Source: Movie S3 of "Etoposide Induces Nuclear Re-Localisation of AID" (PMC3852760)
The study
AID is an enzyme that deaminates cytosine in DNA and can shuttle between cytoplasm and nucleus. The authors study where AID is located in cultured mouse NIH/3T3 fibroblasts exposed to DNA-damaging drugs, using fixed-cell staining and live imaging. Etoposide inhibits topoisomerase II and causes DNA double strand breaks.

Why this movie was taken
It is one of several live-cell examples of the etoposide treatment. Cells were transiently transfected with GFP-AID, so the single grey-scale signal reports where the AID protein is; there is no separate nuclear marker in this movie. Etoposide (200 µM) was present for the first 2 hours, then flushed out and replaced with standard medium. Single panel, 40x oil objective, one image every 10 minutes. The printed clock (hours:minutes) starts at drug addition and runs from 00:00 to 17:10, so drug removal is at about 02:00. The paper's montage from this movie follows two cells. Cells can move out of the frame or focal plane. No scale bar is given.

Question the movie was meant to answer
How is GFP-AID distributed within the cells during and after etoposide treatment, does this change over time, and what state are the cells in over the recording?

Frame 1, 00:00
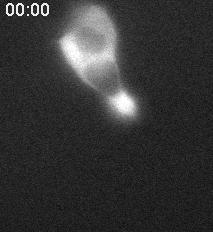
At the moment etoposide is added, these fibroblasts hold most of their GFP-AID in the cytoplasm. The upper cell shows this best, with a dim oval, almost certainly the nucleus, ringed by brighter cytoplasm. A second dim area, bordered by a thin cytoplasmic rim and a very bright mass, is probably the nucleus of a neighbour pressed against it. The boundary between the two cells is not resolved, and the bright masses are probably thick, rounded cytoplasm rather than a specific AID store.

From other work, AID's cytoplasmic position is a steady state: the protein is imported into the nucleus, but CRM1-dependent export through its C-terminal signal, together with cytoplasmic retention, keeps most of it out. This limits cytosine deamination across the genome. The faint signal over the nuclei could be a small nuclear pool or blur from cytoplasm above and below, and without a nuclear marker I cannot separate them.

Etoposide traps topoisomerase II on cut DNA, leaving double strand breaks. The experiment asks whether this damage shifts the balance toward the nucleus, and whether any shift outlasts the two-hour drug pulse. The test is whether these dim nuclei fill with GFP-AID relative to their cytoplasm, and whether the cells stay intact meanwhile.

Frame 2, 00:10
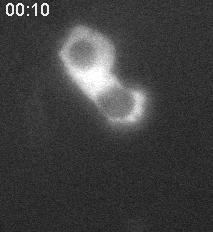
Ten minutes into etoposide, both cells still keep GFP-AID mainly in the cytoplasm. Each dim nucleus is now more clearly outlined, with no sign of filling. In other cells etoposide traps topoisomerase II on DNA within minutes, so damage has probably begun, but it has not visibly tipped AID's import, export and retention balance. The crisper nuclei need not mean more exclusion, since a change in focus or cell thickness would look the same.

The cells themselves have changed shape. The upper one has drawn in its far end, and bright cytoplasm is now concentrated between the two nuclei. The compact mass beside the lower nucleus has become a crescent wrapped around it, which supports reading that dim area as a second nucleus and the mass as thick cytoplasm rather than a fixed AID store. Ordinary actomyosin-driven movement could do this in ten minutes; nothing here ties it to the drug. Both cells look intact, though their shared boundary remains unresolved.

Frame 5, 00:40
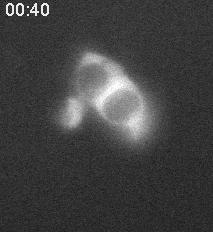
Forty minutes into etoposide, GFP-AID is still mostly cytoplasmic: both nuclei stay darker than the cytoplasm around them. The lower cell's contrast has fallen, because the signal over its nucleus rose by about a quarter from 00:20 while its rim barely brightened; the upper nucleus did not brighten. This could be a small nuclear gain in one cell, but in such a compact pair, blur from cytoplasm above and below the nucleus is more likely. Any early DNA damage signalling has not visibly overcome AID's export and retention.

The cells are reshaping faster than AID is relocating. They first drew into a compact, aligned pair and changed little from 00:20 to 00:30. By 00:40, the thick cytoplasm between the nuclei had thinned to a band, while a bright lobe had appeared beside the upper cell, joined to it by a faint bridge. The upper cell has probably pushed cytoplasm, with its AID, into a protrusion by actomyosin contraction. A bleb, or a separate cell fragment coming into focus, would look similar. The thinning also supports thick cytoplasm, not a fixed AID store, between the nuclei. Without an untreated control, I cannot attribute this movement to etoposide.

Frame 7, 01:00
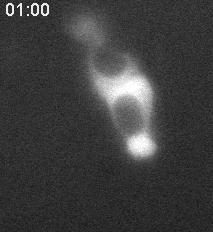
An hour into etoposide, GFP-AID is still excluded from both nuclei, which stand out as dark ovals against brighter cytoplasm. Contrast is stronger than at 00:40 mainly because the signal over both nuclei fell by almost half in the last ten minutes, as the pair stretched out. Much of that earlier signal was therefore probably blur from cytoplasm above and below, so the drop need not mean faster export.

The pair is stretching along one axis. By 00:50 the side lobe was gone and the upper cell had a faint extension at its far end. By 01:00 that extension had become a dim, blurred lobe, probably out of focus, while the lower cell's far end had rounded into a bright knob. The lower nucleus has lengthened along the same axis, probably squeezed as the cell body narrows. Cytoplasm, with its AID, has collected between the nuclei and in the knob. Such rapid extension and withdrawal suggests active actomyosin contraction. The lost lobe fits a retracted protrusion, though a fragment leaving focus remains possible. The knob could be a bleb or a contracted cell end; with both nuclei still well outlined, it does not by itself indicate death.

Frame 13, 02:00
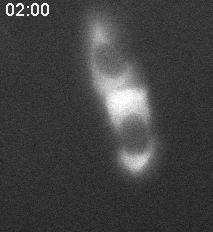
Export and retention still hold GFP-AID in the cytoplasm as the two-hour etoposide pulse ends: both nuclei remain dark ovals throughout. In other cells, blocking CRM1 lets AID build up in the nucleus within an hour or two, so a major loss of export would probably have begun to show. This cannot rule out a small nuclear increase, or a delayed response to breaks already made.

The lower cell drew its end knob back in: by 01:20 its nucleus lay near the tip, with cytoplasm reduced to a thin crescent, and a broader cap then re-formed. This reversibility fits a contracted end or bleb better than a dying fragment. The nucleus also became rounder, probably as squeezing eased.

A straight brightness step now persists between the nuclei, probably the cell-cell contact. The brightest cytoplasm therefore probably belongs to the lower cell, which is thicker or expresses more GFP-AID, rather than being shared as I implied earlier. Both cells look intact.

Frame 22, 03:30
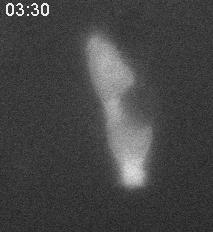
Both cells have lost their cytoplasmic confinement of GFP-AID in the 90 minutes after washout. The lower nucleus was darkest at 02:00 and clearly brighter by 02:30; by 02:40 its signal had nearly tripled inside a still-sharp cytoplasmic rim, which argues against simple blur. It then held about steady while the bright cytoplasm around it dimmed, until the two matched by about 03:10. The upper nucleus brightened over the same steps and had faded into its surroundings by 02:50; now neither nucleus can be outlined. This looks like redistribution into the nuclei up to near-equal levels, not yet nuclear enrichment.

Import has probably overtaken export and retention as a delayed response to the breaks. A leaky nuclear envelope could also equalise the signal. However, in a sister cell carrying a nuclear marker (Movie S5), the marker stayed strongly nuclear while AID equalised. Cell flattening or lost focus may exaggerate the change here. The frames cannot separate altered export from released retention.

The cells are also pulling apart: a cleft has opened at their contact, leaving a narrow strand on one side, which supports two separate cells. Bright cytoplasm remains at the lower cell's far end. Neither cell has fragmented.

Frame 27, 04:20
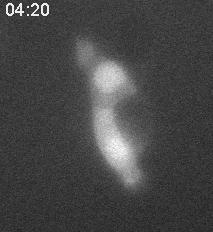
The upper cell has gone from equalised to apparently nuclear-enriched GFP-AID, a little over two hours after washout. A rounded body, almost certainly its nucleus, emerged brighter than its surroundings by 03:50 and kept gaining contrast to 04:20, while the cytoplasm beside it and in its far-end lobe stayed dim. A leaky envelope alone would stop at equal concentrations, so this favours net import with weakened export, or retention inside the nucleus, perhaps on damaged chromatin. However, the nucleus is the thickest part of a spread cell, so thickness could exaggerate the enrichment.

The lower cell is harder to read. It hollowed along the cleft into a curved body, then its side projection shrank and had largely faded by 04:20, leaving a spindle with a bright centre. That centre may be a filled nucleus, or cytoplasm bunched by contraction; its edge is too diffuse to decide. A bridge still spans the contact, and neither cell has fragmented.

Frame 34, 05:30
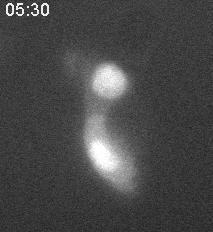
Both cells now concentrate GFP-AID in their nuclei, three and a half hours after washout, so import keeps outrunning export and the shift has outlasted the drug. In the upper cell, the cytoplasmic shoulder beside the nucleus faded between 04:40 and 05:20, while the nucleus brightened into a sharp, round body. Its far lobe and the bridge are now barely visible. Opposite changes in the two compartments strengthen the case for real transfer, and a freely leaky envelope would not sustain this gradient. Thinning or loss of cytoplasm could still add to the contrast.

The lower cell follows more gradually. After briefly broadening at 04:30, its bright centre tightened from 05:00 into a distinct oval within dimmer cytoplasm. It is therefore more likely a filled nucleus than the bunched cytoplasm I allowed for at 04:20.

Weakened export or nuclear trapping could each explain this. The smooth nuclear signal shows no resolvable foci at breaks, and neither cell has fragmented.

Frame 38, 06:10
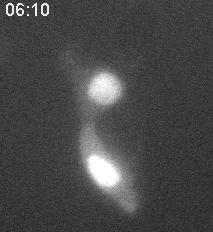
The lower cell is now catching up with its neighbour: its nucleus keeps gaining GFP-AID four hours after washout, so net import, nuclear trapping or both are still at work long after the drug has gone. Its nucleus has brightened from a diffuse-edged centre into a sharp oval, with the clearest step by 06:00, while the cytoplasm on either side has dimmed and narrowed into tapered ends. This settles the bright centre as a filled nucleus. Its signal now looks saturated, so further enrichment, or any foci inside it, could be hidden.

The upper nucleus has barely changed in brightness and its cytoplasm is almost empty of signal. It has probably neared a new steady state, with little cytoplasmic AID left to import.

The lower cell remains a spindle, its nucleus slightly farther from the upper one, and a faint bridge persists. Neither nucleus has shrunk or fragmented, so nuclear AID does not here coincide with visible death.

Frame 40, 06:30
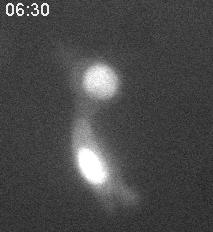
Nuclear enrichment of GFP-AID holds in both cells four and a half hours after washout, so the new import-export-trapping balance is being maintained rather than reversed. The upper nucleus is about as bright as before. The lower one remains saturated, hiding any further gain, while its cytoplasm keeps a dim pool of AID. The smooth outlines of both nuclei give no sign of condensation or fragmentation.

The lower cell is still motile. Its far end broadened by 06:20 and split into two faint prongs by 06:30, while the nucleus shifted sideways away from that end and turned more in line with the arm toward its neighbour. Actomyosin pulling with uneven adhesion at the far end probably explains this, though the prongs could be thin cytoplasm spreading. The upper cell's far lobe showed faintly at 06:20 only, so a bleb and a focus change are equally possible. The bridge persists.

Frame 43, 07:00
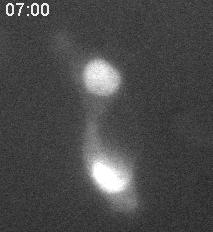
Five hours after washout, both cells still hold GFP-AID mainly in their nuclei, so the shifted balance persists while the cells keep moving. The upper nucleus is about as bright as before, only slightly less round. Its far extension now stays faintly visible from 06:40 to 07:00, which favours a real, thin process over the one-off bleb I allowed at 06:30.

The lower cell is redistributing its cytoplasm. Its two prongs became one broad end by 06:40, the nucleus moved toward that end, and the arm to its neighbour thinned. The nucleus looked wider and bean-shaped at 06:50. By 07:00 it had a narrower saturated core with a dimmer shoulder on the side facing the gap between the cells. Cytoplasm bunching beside a turning or tilted nucleus, probably under actomyosin tension, would explain this. Leakage from the nucleus is possible but not shown, because saturation hides its true level. The bridge persists, and neither nucleus has fragmented.

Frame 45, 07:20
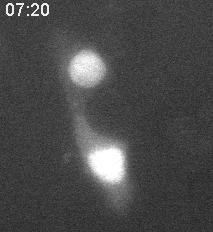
Both cells keep GFP-AID concentrated in their nuclei, but they are now moving those nuclei within their cell bodies. The upper nucleus shifted toward its own faint far extension, mostly after 07:10, and became rounder at similar brightness. Because the extension's tip stayed nearly still, this is probably nuclear translocation into a process that was already anchored, by actomyosin or microtubule motors.

The lower nucleus reversed direction, moving toward the arm to its neighbour, while the far end narrowed and swung sideways into a taper. The dimmer shoulder was gone by 07:10, which argues against progressive leakage and fits a tilted nucleus or passing cytoplasm. By 07:20 the saturated area was broader and more angular. The nucleus may have turned flatter, or thick cytoplasm may have bunched against it; more AID import is possible, but saturation hides it.

The bridge persists, and neither cell shows fragmentation.

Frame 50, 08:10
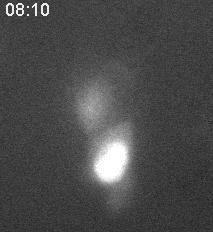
The upper cell appears to be losing its spread, anchored state about six hours after washout. By 07:30 its nucleus had blurred and dimmed on the side facing the gap while the opposite side stayed brighter, as if it were tilting out of focus. It kept edging toward its own far extension until about 07:50, holding its distance from the neighbour, then reversed by 08:00. Between 08:00 and 08:10 the far extension disappeared and the cell body jumped inward, cutting the distance between the nuclei by about a third in one step and leaving a diffuse, dim nucleus with a faint halo trailing to one side. Release of the far attachment, followed by contractile recoil and rounding upward, probably explains this. The lower cell stays comparatively sharp, so a focus shift across the whole field is unlikely. Nuclear leakage or early death could also dim the signal, and I cannot exclude either; there are no visible fragments.

The lower cell keeps GFP-AID in its nucleus, which became oval again by 07:30, supporting the earlier turning or bunching over new import. Its cytoplasm broadened toward the neighbour, then narrowed to one side by 08:10. The distinct bridge is gone as the cells close up.

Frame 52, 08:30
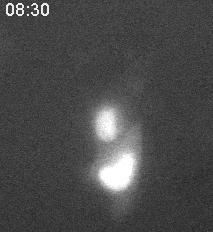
The upper cell still holds GFP-AID in its nucleus, six and a half hours after washout. The nucleus was still dim and blurred at 08:20, then returned by 08:30 as a sharp, narrow, bright oval with little signal around it. Refilling a leaky nucleus this completely in twenty minutes is unlikely, so the dimming at 08:10 was probably tilt or lost focus as the cell rounded, not leakage or early death. Refocusing, or a more compact nucleus, may explain the brightness without new import. The nuclei drew closer until 08:20, then both moved on in the same direction with the gap unchanged, so the upper cell's recoil has largely run out. It trails a faint, thinning process behind it, as expected of a retracting tail still partly attached.

The lower nucleus is being deformed: a shallow notch at 08:20 deepened by 08:30 on the side facing the upper cell, while dim cytoplasm extended alongside that cell's nucleus. Crowding by the neighbour or perinuclear actomyosin tension could indent it, though saturation blurs nucleus and adjacent bright cytoplasm together. The bright body remains one piece, so this is not fragmentation.

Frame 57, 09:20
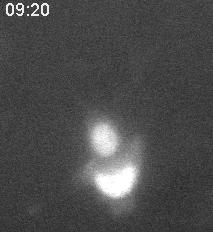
GFP-AID stays concentrated in both nuclei more than seven hours after washout, so the shifted import, export and trapping balance is still being held. The upper nucleus widened from a narrow to a broader oval by 08:50 at similar brightness, with little signal around it. Its compactness at 08:30 was therefore probably orientation or squeezing rather than lasting condensation.

The upper cell keeps closing on its neighbour, mainly between 08:40 and 09:00, and then nearly stops. Its trailing patch has thinned to a very faint process that is still traceable behind it at 09:20. It is probably a retraction fibre or stretched tail left by the cell as it withdraws, although so little AID-bearing cytoplasm remains in it that its attachment cannot be seen.

The lower nucleus's notch became shallower by 08:50, then returned as a broad hollow facing the upper nucleus, so this deformation is reversible. Dim cytoplasm now extends around both sides of that nucleus, probably as the lower cell moulds around its neighbour. Crowding fits, but dim cytoplasm separates the nuclei, so internal pulling around the centrosome or by actomyosin is equally possible. Saturation still hides the true nuclear edge; neither nucleus has visibly fragmented.

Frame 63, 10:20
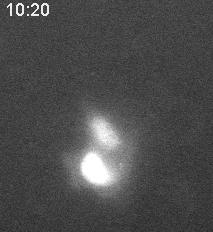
Both cells keep GFP-AID in their nuclei more than eight hours after washout, while those nuclei are being turned and reshaped.

The lower nucleus is coming out of its crescent shape. The arm away from the upper cell's trailing side dimmed by 09:40, and the bright body then gathered at the opposite end, becoming a compact, one-sided oval by 10:10. The two nuclei drew closer by 09:40 and have kept that spacing since, moving together. Nuclear rotation with one arm tilting out of focus, or bright cytoplasm draining from beside it, could explain the change. Its flattened side now faces a broad zone of the cell's own dim cytoplasm rather than the upper nucleus. This weakens crowding as the cause of the hollow and favours internal pulling, perhaps around the centrosome, which is not labelled.

The upper nucleus tilted gradually, then narrowed into a slanted rod mainly after 10:10. It may be squeezed or turned edge-on, as its earlier narrowing reversed. Neither nucleus has visibly fragmented, and saturation still hides the lower one's AID level.

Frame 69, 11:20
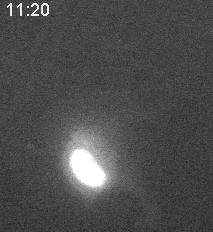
The lower cell keeps GFP-AID strongly nuclear more than nine hours after washout, but the upper cell's nucleus can no longer be seen. That nucleus broadened from its rod shape by 10:40, so the narrowing was again reversible, while it slid alongside its neighbour. It then dimmed and blurred abruptly by 10:50 and could not be identified by 11:00. The upper cell, poorly anchored since 08:10, has probably rounded up or moved over or under its neighbour, leaving the focal plane or being masked by the saturated signal. The pair's summed signal fell by only about 2% from 10:40 to 11:20, although the upper cell had carried at least a quarter of it. Membrane rupture with loss of its GFP-AID is therefore unlikely, but its state is unknown.

The lower nucleus became a larger, smoother oval by 10:50, and its saturated area grew by about 40% by 11:20. Overlap with the hidden cell probably contributes, though flattening, turning or further import could too. A dim cap beyond its end may be the lower cell's cytoplasm or the blurred upper cell. A faint process extends from the opposite end from 10:50, suggesting continued spreading, and the nucleus shows no fragmentation.

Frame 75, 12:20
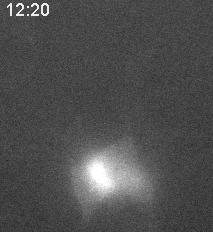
The lower cell appears to be losing some of its nuclear GFP-AID about ten hours after washout, while it spreads. Its nucleus narrowed but stayed saturated and sharp-edged until 11:40, then its border softened from 11:50 and the saturated core shrank, most clearly from 12:00 to 12:20. Over the same last steps the dim cytoplasm brightened and fanned out, forming several corners by 12:20. The faint process seen earlier now lies along this broad side, probably a spreading lamella.

Opposite changes in nucleus and cytoplasm would fit export regaining ground or nuclear AID being released, perhaps as damage signalling fades. A leaky envelope is also possible. However, the softer edges suggest that the nucleus is partly leaving the focal plane, which would shrink the saturated core without real loss. Blur alone explains the angular cytoplasm less well, but spreading, or the missing upper cell coming back alongside, could account for it. The nucleus remains the brightest compartment, without visible fragmentation.

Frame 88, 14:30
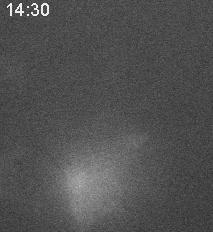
The lower cell no longer shows clear nuclear enrichment of GFP-AID twelve and a half hours after washout. Its nucleus lost most of its saturation by 12:30, was diffuse by 13:00, and can no longer be outlined from 13:10; only a dim patch near one edge remains at 14:30.

Until 13:10 the surroundings gained nearly everything the nucleus lost, with the pair's summed signal down only about 5% since 12:20. This fits AID moving back out of the nucleus, by renewed export or a leaky envelope, but pure blur would also conserve light. In a sister cell (Movie S1), AID left the nucleus over much the same hours and a dark nucleus reappeared in bright cytoplasm. Here no dark nucleus is resolved, so re-export is not shown. After 13:10 the summed signal fell by about another fifth while the faint halo widened and part of the cell reached the edge of the view. Strong defocus therefore explains much of the dimming. Some proteasomal loss of nuclear AID, known from other cells (PMC4565580), cannot be excluded.

A compact second body appeared beside the nucleus at 12:30, supporting the missing upper cell's return, though a bleb is possible. A body on that side brightened and elongated by 13:40, then faded to a thin process. Such remodelling suggests at least one cell stayed attached and motile, but viability is uncertain.

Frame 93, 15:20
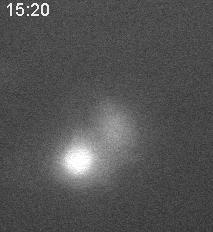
At least one cell is now a compact, strongly fluorescent body thirteen hours after washout. From 14:30 to 15:00 the dim cell material shifted toward the upper cell's former position, drew in its trailing tip and became still more diffuse. By 15:10 a saturated oval had appeared within it, becoming rounder by 15:20 as a dimmer neighbouring body grew more distinct. That is probably the second cell, though a lobe of the same cell is possible.

The pair's summed signal has also climbed back in twenty minutes to within a few percent of its 12:20 level. New synthesis could hardly do this, so most of the GFP-AID was probably still there while the cells were out of focus, unless this body drifted in from elsewhere. Contractile rounding and detachment, with the cell moving back toward focus, would fit. Such compaction could reflect late damage-induced death or, less likely, mitotic rounding; no blebbing, fragments or chromosomes are resolved. With no distinguishable nucleus or cytoplasm, the brightness cannot show whether AID is still nuclear.

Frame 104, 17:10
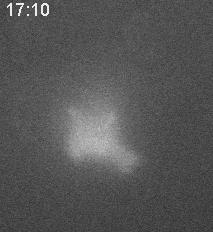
At least one cell still appears attached and able to reshape fifteen hours after washout, but sustained nuclear enrichment of GFP-AID is no longer evident. The compact body was still bright at 15:30 and had gone by 15:40, leaving dim, irregular cell material. A brighter centre gathered by 16:20, then spread out from 16:30. A dim second lobe showed beside it at 16:30 and 16:40 and had merged by 16:50, so both cells may still be present. By 17:10 the signal filled an angular body with concave sides, as expected when actomyosin tension pulls between adhesions. One corner process, faintly visible from 15:40, persisted and thickened, which supports real anchorage.

This reversibility makes terminal compaction, which I suggested at 15:20, less likely, and no division is seen. A loose cell briefly crossing the focal plane could also explain that body.

The centre at 16:20 may have been a nucleus or thick cytoplasm. The nearly even signal now could mean AID has re-equilibrated. Re-export is plausible, because sister cells that stayed readable (Movies S1 and S4) regained dark nuclei hours after enrichment. Here, however, blur and possible overlap of two cells could hide a nucleus, so recovery of cytoplasmic localisation is not shown, and each cell's fate remains unresolved.

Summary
AID's location reflects a balance between nuclear import, CRM1-dependent export and cytoplasmic retention (known from other work). Through the etoposide pulse (00:00–02:00) this balance kept GFP-AID mostly cytoplasmic in both fibroblasts, whose nuclei stayed dark. After washout it shifted: both nuclei were filling by 02:30–02:40, and neither could be outlined at 03:30. GFP-AID then became concentrated in the upper nucleus from about 03:50 and in the lower one from about 05:00, while cytoplasmic signal fell. The pair's summed signal stayed nearly constant throughout, so this is redistribution rather than new protein. It points to net import with weakened export, nuclear trapping or both.

Enrichment lasted for hours while the cells migrated, retracted and reshaped their nuclei. The upper cell apparently lost its far anchorage around 08:10, and its nucleus could not be identified from 11:00, although the summed signal did not drop. The lower nucleus lost clear contrast between about 11:50 and 13:10, as the surroundings gained nearly what it lost; re-export, leakage and defocus all fit. A compact bright body was present at 15:10–15:30. By 17:10 an angular, apparently attached body remained, with no distinguishable nucleus.

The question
The movie answers partly. Redistribution is clear: GFP-AID is cytoplasmic at 00:00–02:00, near-equal at 03:30 and nuclear by 05:30–07:00, remaining so in both cells at 10:20. The change is therefore delayed and outlasts the drug by at least eight hours. Whether it later reverses is unclear here, because blur and possible cell overlap hide the compartments at 17:10. It can reverse: in Movies S1 and S4, enriched nuclei became dark again within the recording.

The cells looked intact and motile through 10:20, without visible fragmentation. Afterwards their identities and fates are uncertain; neither death nor division is shown. With two cells, no untreated control and no nuclear or damage marker, the movie cannot prove that DNA breaks caused the shift or identify its mechanism.

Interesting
1. Both touching cells shifted within about forty minutes of washout. The medium change is unlikely to be the trigger, because cells in Movies S1 and S4 began during the drug pulse; others in S4 followed hours later, and one did not shift lastingly. Delayed damage signalling or cell-cycle state could set the timing. Untreated cells also show nuclear AID pulses, but only of about 30 minutes and in about 10% of cells (PMC6411215), and etoposide did not shift AID significantly in B lymphoma cells (PMC4914351). Compare mock-treated cells and other break inducers, with a cell-cycle reporter.

2. The brighter lower cell reached nuclear enrichment later and kept more cytoplasmic AID. High expression might saturate import or nuclear trapping. This is weak evidence from one pair, with saturation and thickness confounding it. Measure nuclear fraction against expression in many cells using unsaturated z-stacks, and photobleach nuclear GFP-AID to test trapping.

3. The lower nucleus repeatedly notched and became crescent-shaped (08:20–09:20), then rounded. Actomyosin or centrosomal pulling, perhaps on a softened nucleus, could cause this. I am moderately sure the shape changes are real, since saturation blurs the edge. Image lamin, actin and centrosomes with and without etoposide, and inhibit myosin II.

